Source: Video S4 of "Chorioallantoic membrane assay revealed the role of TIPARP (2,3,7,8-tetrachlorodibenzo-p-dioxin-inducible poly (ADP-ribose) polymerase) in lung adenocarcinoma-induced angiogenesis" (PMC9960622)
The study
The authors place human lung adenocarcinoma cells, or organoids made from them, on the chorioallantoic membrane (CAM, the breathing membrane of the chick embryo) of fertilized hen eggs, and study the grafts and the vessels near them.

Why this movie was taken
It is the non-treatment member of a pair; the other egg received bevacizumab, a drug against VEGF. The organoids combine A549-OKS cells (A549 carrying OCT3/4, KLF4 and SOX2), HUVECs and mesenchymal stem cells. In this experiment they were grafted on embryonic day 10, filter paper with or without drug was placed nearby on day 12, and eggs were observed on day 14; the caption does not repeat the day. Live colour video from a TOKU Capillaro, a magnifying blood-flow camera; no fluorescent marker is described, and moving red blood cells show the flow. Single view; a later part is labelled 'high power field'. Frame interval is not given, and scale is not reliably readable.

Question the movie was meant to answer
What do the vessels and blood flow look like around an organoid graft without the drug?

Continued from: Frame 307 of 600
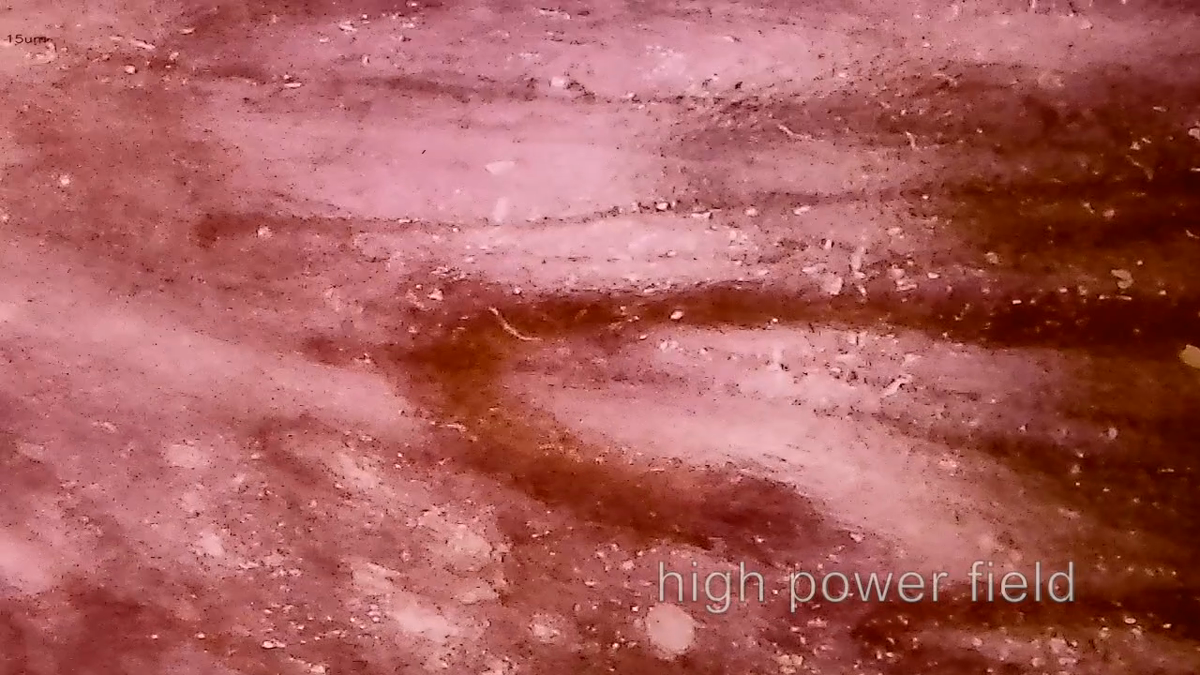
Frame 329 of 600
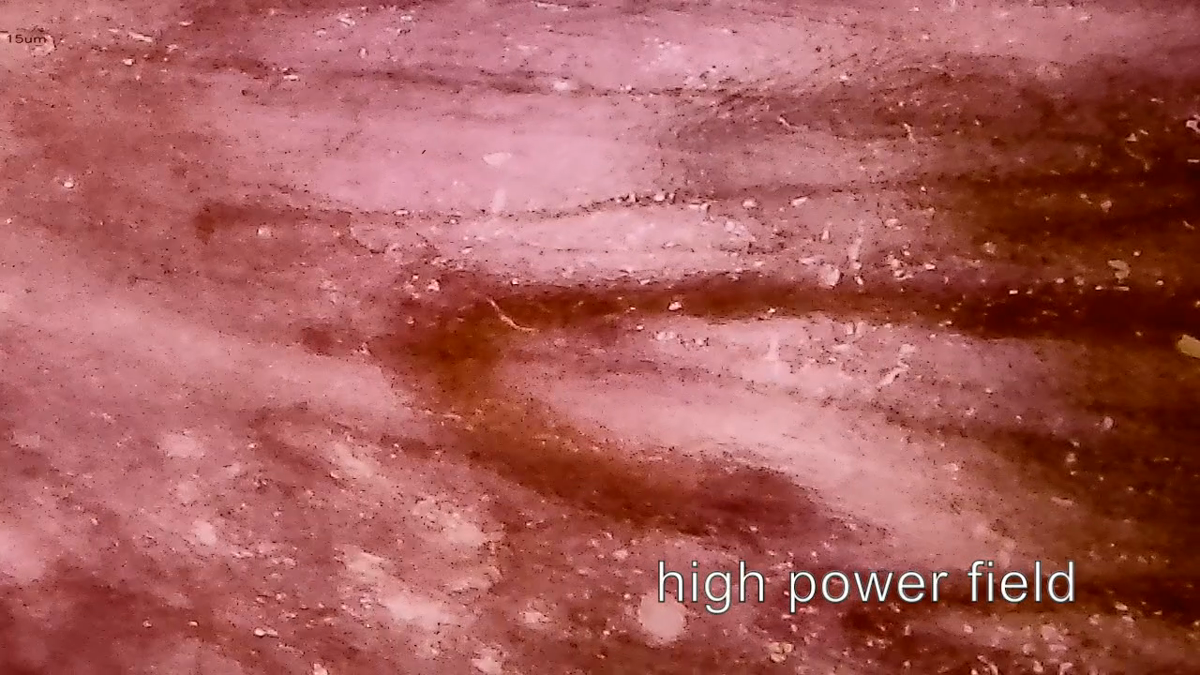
Red cells are visibly flowing at high power, in the fine vessel between the hairpin's limbs. Dark clumps there advance along its gently curved course toward the bend, against a background of surface grains that move only with the tissue. Blood is thus travelling toward the graft side in at least one small host vessel. It could be a feeding arteriole or capillary, or a venule collecting blood and joining the hairpin near its bend; direction alone does not tell.

The hairpin itself stays filled, and no flow can be seen in it. The darker patch in its fading limb neither advances nor disperses, which supports a fixed difference in blood depth or overlying tissue. No new branch, constriction or leak appears.

The membrane creeps gradually, with the vessel, the pale strip and the round pale body moving in broadly the same direction and without an abrupt step. The limbs do not visibly close or open. Slow settling of the membrane over the embryo, or camera drift, probably explains this better than vasomotion or graft contraction.

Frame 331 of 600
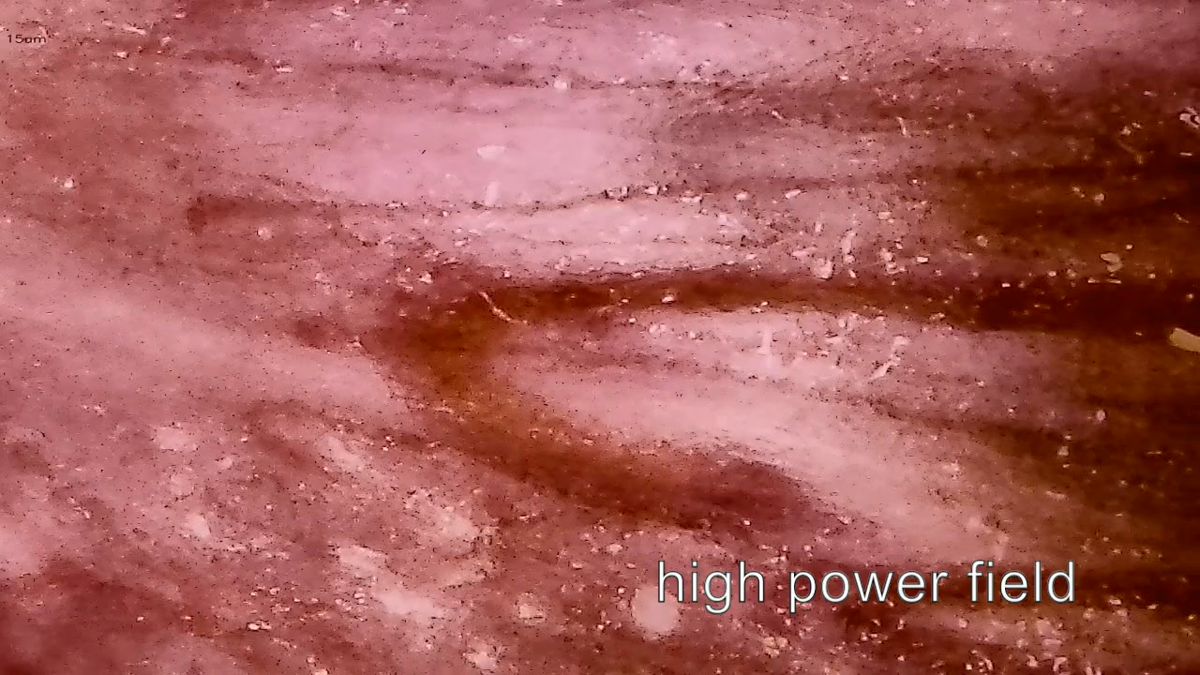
The membrane makes another quick, small jump, carrying the hairpin vessel and its surroundings as one piece. The bend, the darker patch in the fading limb, the pale strip and the round pale body all move by nearly the same amount, slightly along the hairpin in the direction its bend points and slightly sideways. The step's abruptness, after the slow creep before it, fits a push from embryonic movement or the pulse, or a jolt of the camera; one step cannot separate them.

Both limbs stay filled at unchanged calibre, so the vessel shows no vasomotor response. The grainy line along the vessel's margin looks crisper, but so do surface grains away from vessels, so this is probably a change in sharpness and not new filling. One step is too short to follow the red cells that were moving in the fine vessel between the limbs, and the hairpin's own blood column shows none.

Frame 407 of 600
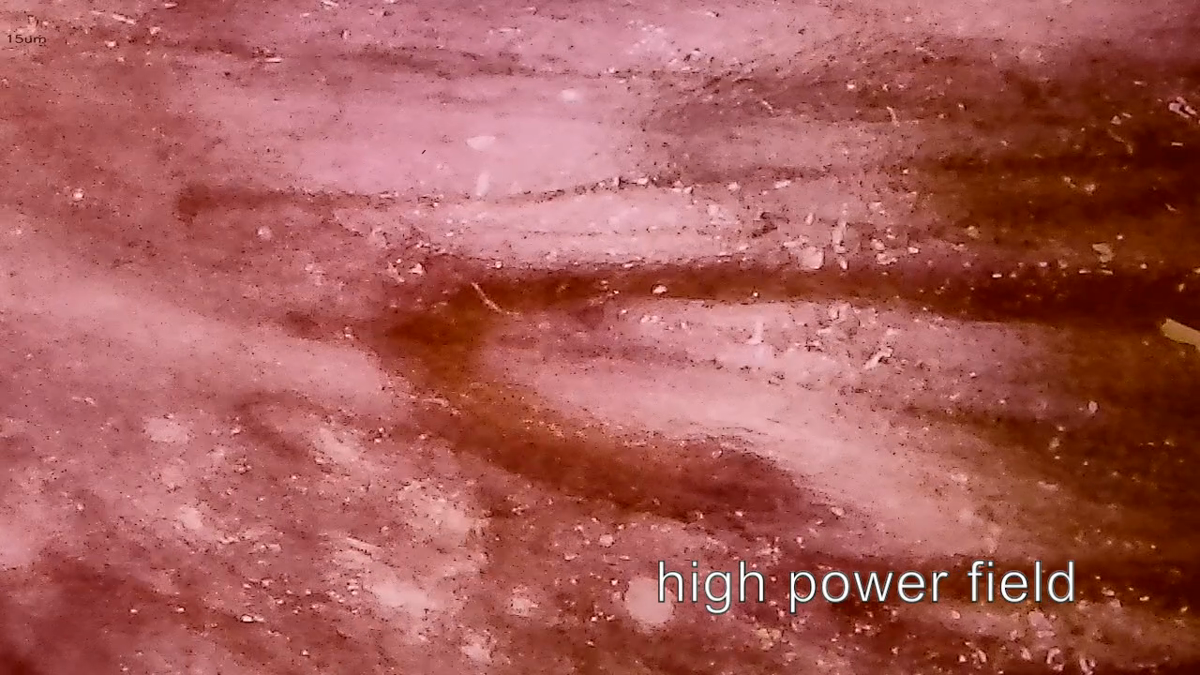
Blood flows steadily toward the bend in the fine vessel between the hairpin's limbs. Dark red-cell clumps enter from the end away from the graft, follow the vessel's curve and slow by about a third or more as they near the bend. The vessel may widen, branch or dip there, since any of these would slow the apparent speed. A weaker stream also seems to run round the outer margin of the bend, leading toward the fading limb. If the two connect, blood arriving near the bend would leave by that limb, but the link itself is not visible.

The hairpin stays filled with both limbs at steady calibre, so its wall shows no constriction, dilation or new branching. The whole bed is carried in the direction the bend points and slightly sideways, with small reversals, which fits membrane settling or camera drift better than pull from the graft.

Pale grains and a curved fibre lying across the hairpin's blood column stay at the same points along it. They are probably surface material and cannot serve as flow tracers, so flow in the trunk stays unseen. Neither limb visibly swells and relaxes, but pulsation can be small, and the sampling may miss it.

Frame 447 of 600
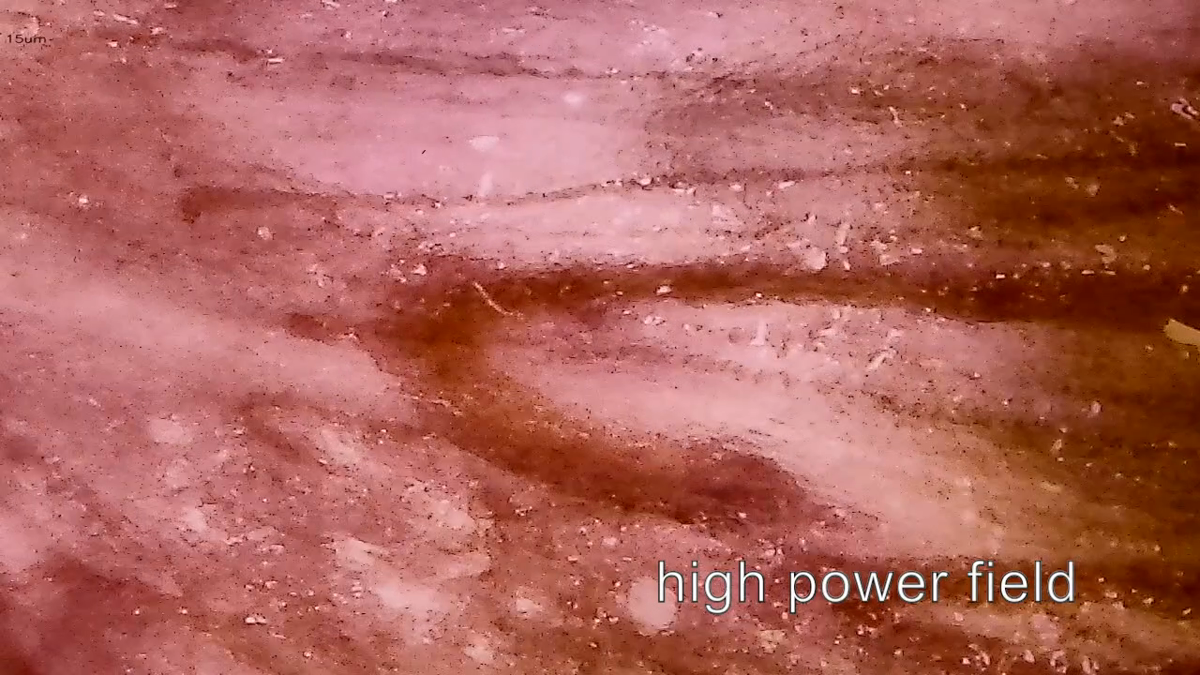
The fine vessel between the hairpin's limbs stays perfused: clumps of red cells pass one after another toward the bend, with paler gaps between them. This uneven, clumped passage shows that red cells are not evenly spread in the vessel, a common state in small vessels where red cells and plasma divide unequally. The weaker stream round the bend's outer margin also persists. The hairpin remains filled, its limbs keep their course and calibre, and the darker patch stays in place, so its wall shows no vasomotor response. The bed makes only small shared shifts.

Late in this interval, the tissue between and around the limbs, away from the bend, becomes paler and changes hue. That could suggest blood leaving the membrane's capillary plexus, or a change in haemoglobin oxygenation. However, the change crosses the large vessel, its neighbouring pale strip and the intervening tissue together, without a front following any vessel, so altered lighting or camera colour balance is more likely. A reduction in plexus blood is not strictly excluded, but nothing visible supports it.

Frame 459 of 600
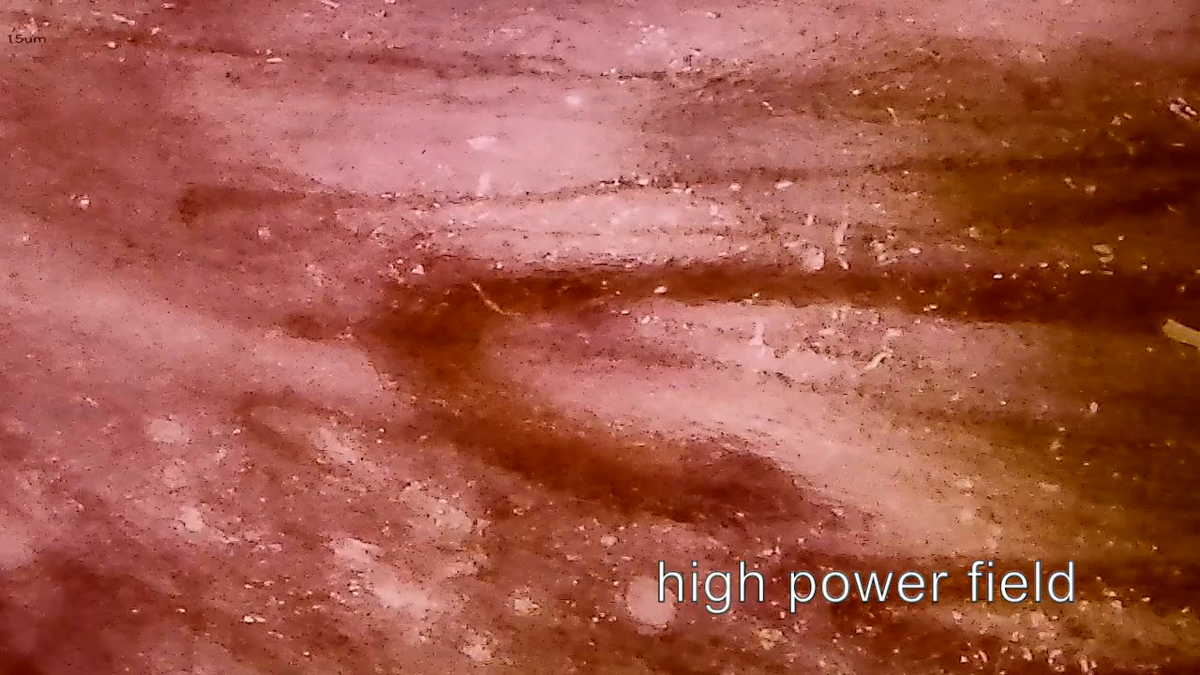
The hairpin vessel holds its course, calibre and filling, and its wall shows no vasomotor response. Grains and the fibre over the blood column keep their places along it, so even the shared drift is almost absent. In the fine vessel between the limbs, clumps probably still move toward the bend at about the same pace, although this stretch is too short to be certain.

The paling noted last time reverses. Tissue around the wider limb, away from the bend, first lightens further, then darkens again by the end. Blood leaving and refilling the capillary plexus could in principle do this, but the lightening and darkening cross the large vessel and the tissue on both sides together, fade gradually toward the bend, and follow no vessel branch. The bend and the tissue beyond it brighten and darken in step, only less. The limb's edges stay put throughout, so its blood volume has probably not changed. This further favours uneven illumination or camera exposure over a perfusion pulse, and makes a lasting loss of plexus blood unlikely. These brightness swings therefore cannot serve as a measure of flow or oxygenation.

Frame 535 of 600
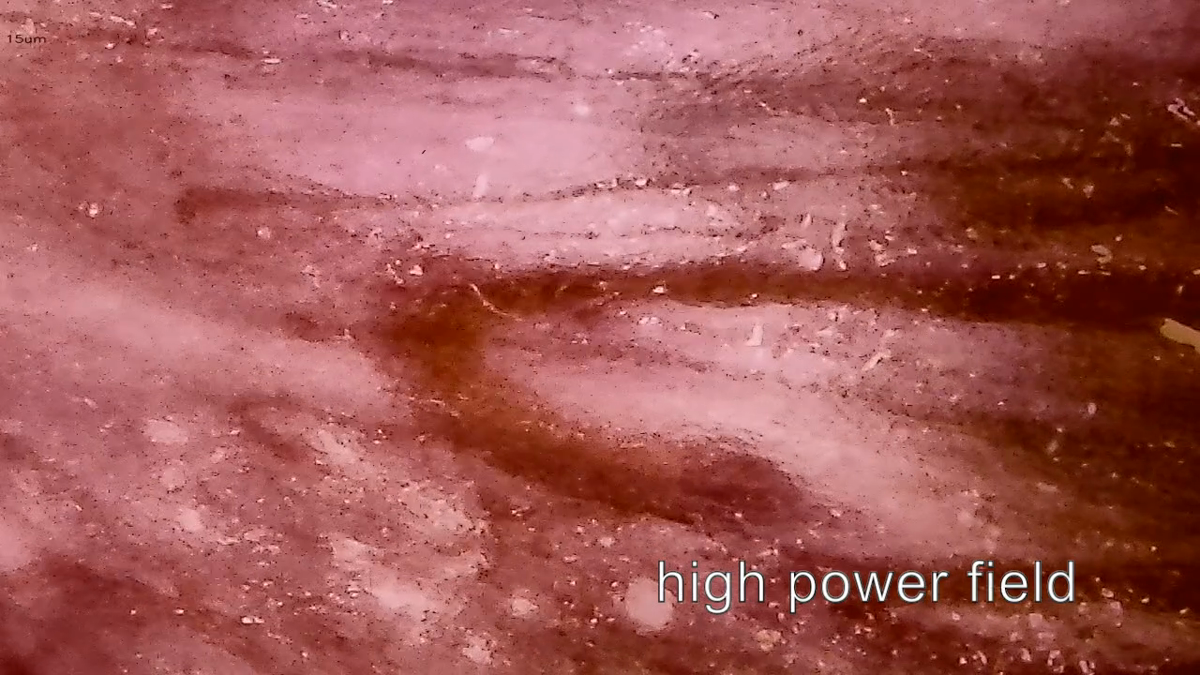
With the membrane almost still, the fine vessel between the hairpin's limbs shows its flow most plainly: red-cell clumps keep travelling toward the bend at the same pace as before the brightness swing. The fainter stream round the bend's outer margin, toward the fading limb, also continues. The swing in brightness therefore did not mark any lasting stop in this local circulation. The hairpin stays filled, both limbs keep their edges, and the darker patch stays in place, so its wall shows no vasomotor response. No grain or gap advances along the hairpin's own column, but a dense column could be flowing unresolved.

The tissue around the wider limb darkens early in the interval, then wavers around that level. Refilling of the capillary plexus or falling haemoglobin oxygenation could darken tissue, but the change crosses the limb and its surroundings together, with no advancing front. Blood at the bend and the tissue beyond it also darken early and then recover, and the pale fibre beside the limb, which holds no blood, seems to dim too. Lighting or camera exposure therefore remains the better explanation.

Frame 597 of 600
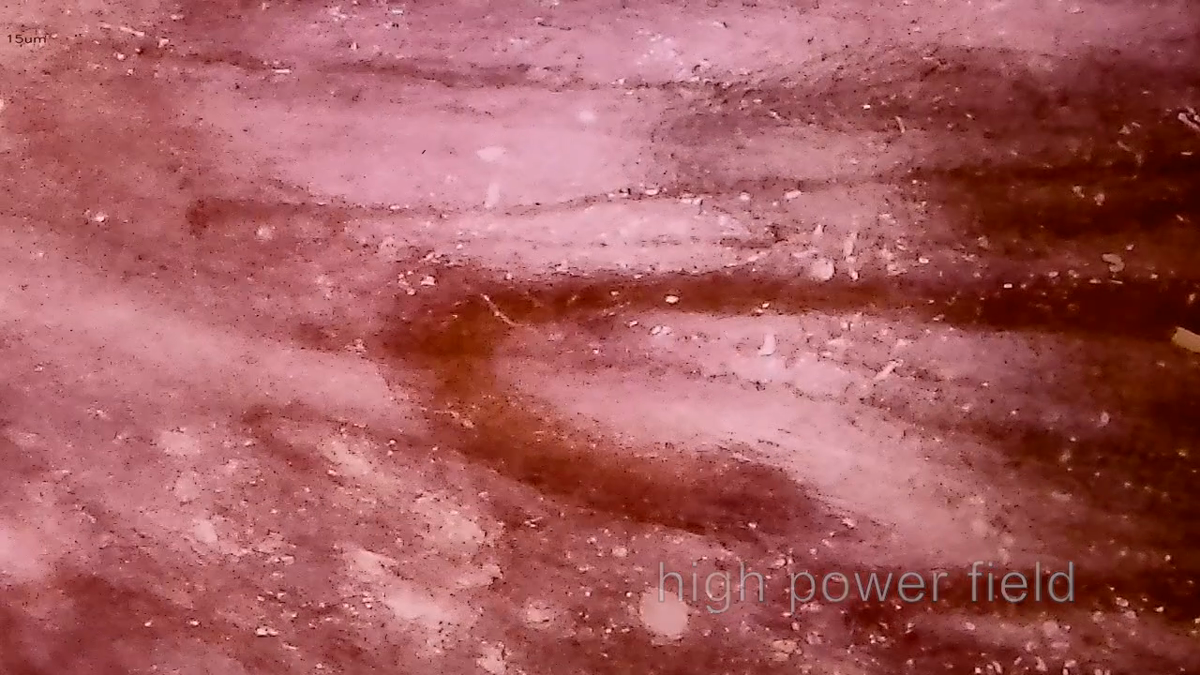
The fine vessel between the hairpin's limbs is still carrying red cells toward the bend as the recording nears its end, at a pace like that at the start of the high-power view. Flow has therefore been sustained, with no reversal seen. The fainter stream round the bend's outer margin also persists. The hairpin itself ends this stretch as it began, filled and at steady calibre, with no vasomotor response and no red-cell movement visible in its own column.

The membrane makes one small early shift and then almost holds. Vessel, surface fibre and round pale body move together along the limbs, away from the bend, opposite to much of the earlier creep. That reversal fits passive settling or camera movement and gives no sign of steady pull by the graft. Tissue around the wider limb shifts in hue, but vessel and surroundings change together, so colour balance is a likelier cause than oxygenation.

The untreated egg therefore shows host vessels converging on the graft, with persistent hairpins and at least one perfused fine vessel running toward it. These frames do not show new growth or the graft's own HUVECs joining the circulation. Whether VEGF sustains this layout needs the bevacizumab-treated egg and replicates.

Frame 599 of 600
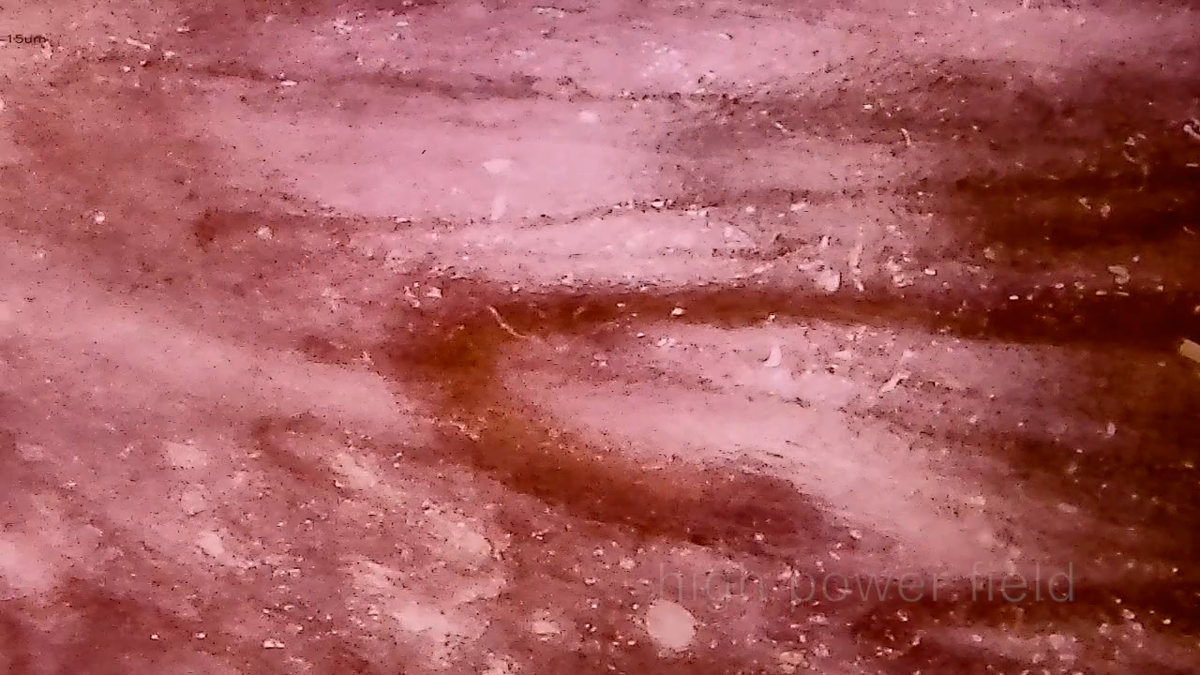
The membrane makes one last abrupt jump, carrying the hairpin vessel as one piece. After holding still at first, the bend, both limbs, the curved fibre over the blood column and the round pale body shift by nearly the same amount, mainly crosswise toward the fading limb and slightly away from the bend. At least one speck stays put, so it probably sits on the optics. A push from embryonic movement or the pulse, or a jolt of the camera, could each do this, and a single step cannot separate them.

The vessel stays filled at unchanged calibre, and the darker patch keeps its place in the fading limb, so neither vasomotion nor a moving bolus is seen. Surface grains look slightly altered on and off the vessel alike, so they do not report red cells. One step is too short to follow flow, so the earlier reading stands: red cells move in the fine vessel beside the hairpin, while flow in the hairpin itself has not been shown.

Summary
The chorioallantoic membrane carries the chick embryo's blood through arteries, a gas-exchange capillary plexus and veins. Here it also supports a human organoid, which needs host blood once diffusion falls short. At low power (frames 1–299), blood-filled host trunks and fine spoke-like lines converge on pale, cloudy tissue, probably the graft under thickened membrane. Several trunks form hairpins pointing toward it. After a cut, high power (frames 301–599) shows one hairpin filled around its bend.

Red cells flow in a fine vessel between that hairpin's limbs. Dark clumps travel toward the bend, and so toward the graft, faintly at low power and clearly at high power (frames 331–447 and 459–597), slowing as they near the bend. A weaker stream runs round the bend's outer margin toward the fading limb.

Vessel layout, filling and calibre hold within each view. The bed swings, drifts and jumps, and returns close to its starting place in the low-power view by frame 299. Embryonic movement, the pulse or camera motion could cause this. Dark specks that cross vessels (frames 133–299) are probably particles in the surface film. Paling and darkening near frames 447–535 affect vessel and tissue together, so lighting is likelier than perfusion. No sprouting, vasomotion or leak was seen.

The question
The movie answers this largely for layout and partly for flow. Without bevacizumab, filled host vessels surround and converge on the graft (frames 1 and 205), a nearby hairpin stays filled at steady calibre (frames 307, 447 and 599), and at least one fine vessel carries red cells steadily toward the graft. Flow inside the trunks could not be followed. That does not mean stasis, because dense or fast columns hide their motion. Nor is it known whether the fine vessel feeds the graft or is a venule joining the hairpin.

The layout fits attraction by graft-derived VEGF, but also traction or vessels present beforehand. On this membrane even cell-free scaffolds induce a spoke wheel [PMC8074929]. One untreated egg cannot show dependence on VEGF; that needs the bevacizumab egg, ungrafted controls and replicates.

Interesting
First, the flow beside the hairpin is local and directed (frames 331–597). Blood arriving between the limbs and leaving round the outer margin would make a small circuit near the graft, but the connection is not visible. Direction in the between-limb vessel is well supported; the outer stream is weaker. Faster imaging with a known interval and scale, and a fluorescent plasma tracer, would test the circuit and give speeds.

Second, several host trunks bend back toward the graft (frames 1, 205 and 307). Contracting stroma may have tented existing vessels, or growth may have lengthened them. The shape is clear; its cause is not. Daily imaging from grafting, with and without myosin inhibition or mesenchymal stem cells, would separate these.

Third, the graft's centre shows little visible blood while its surroundings are rich in it (frames 1 and 205). The core may be poorly vascularized, or opaque tissue may hide vessels; confidence is low. Intravascular lectin, hypoxia staining, and sections stained for human and chick endothelium would test perfusion and whether the HUVECs connect.

Fourth, beaded dark lines near the graft keep their grain pattern (frames 1 and 205) while the perfused vessel beside the hairpin does not. Particle-lined membrane creases are moderately favoured over stalled or clotted blood. Rinsing the surface, then histology for fibrin and red cells, would distinguish them.

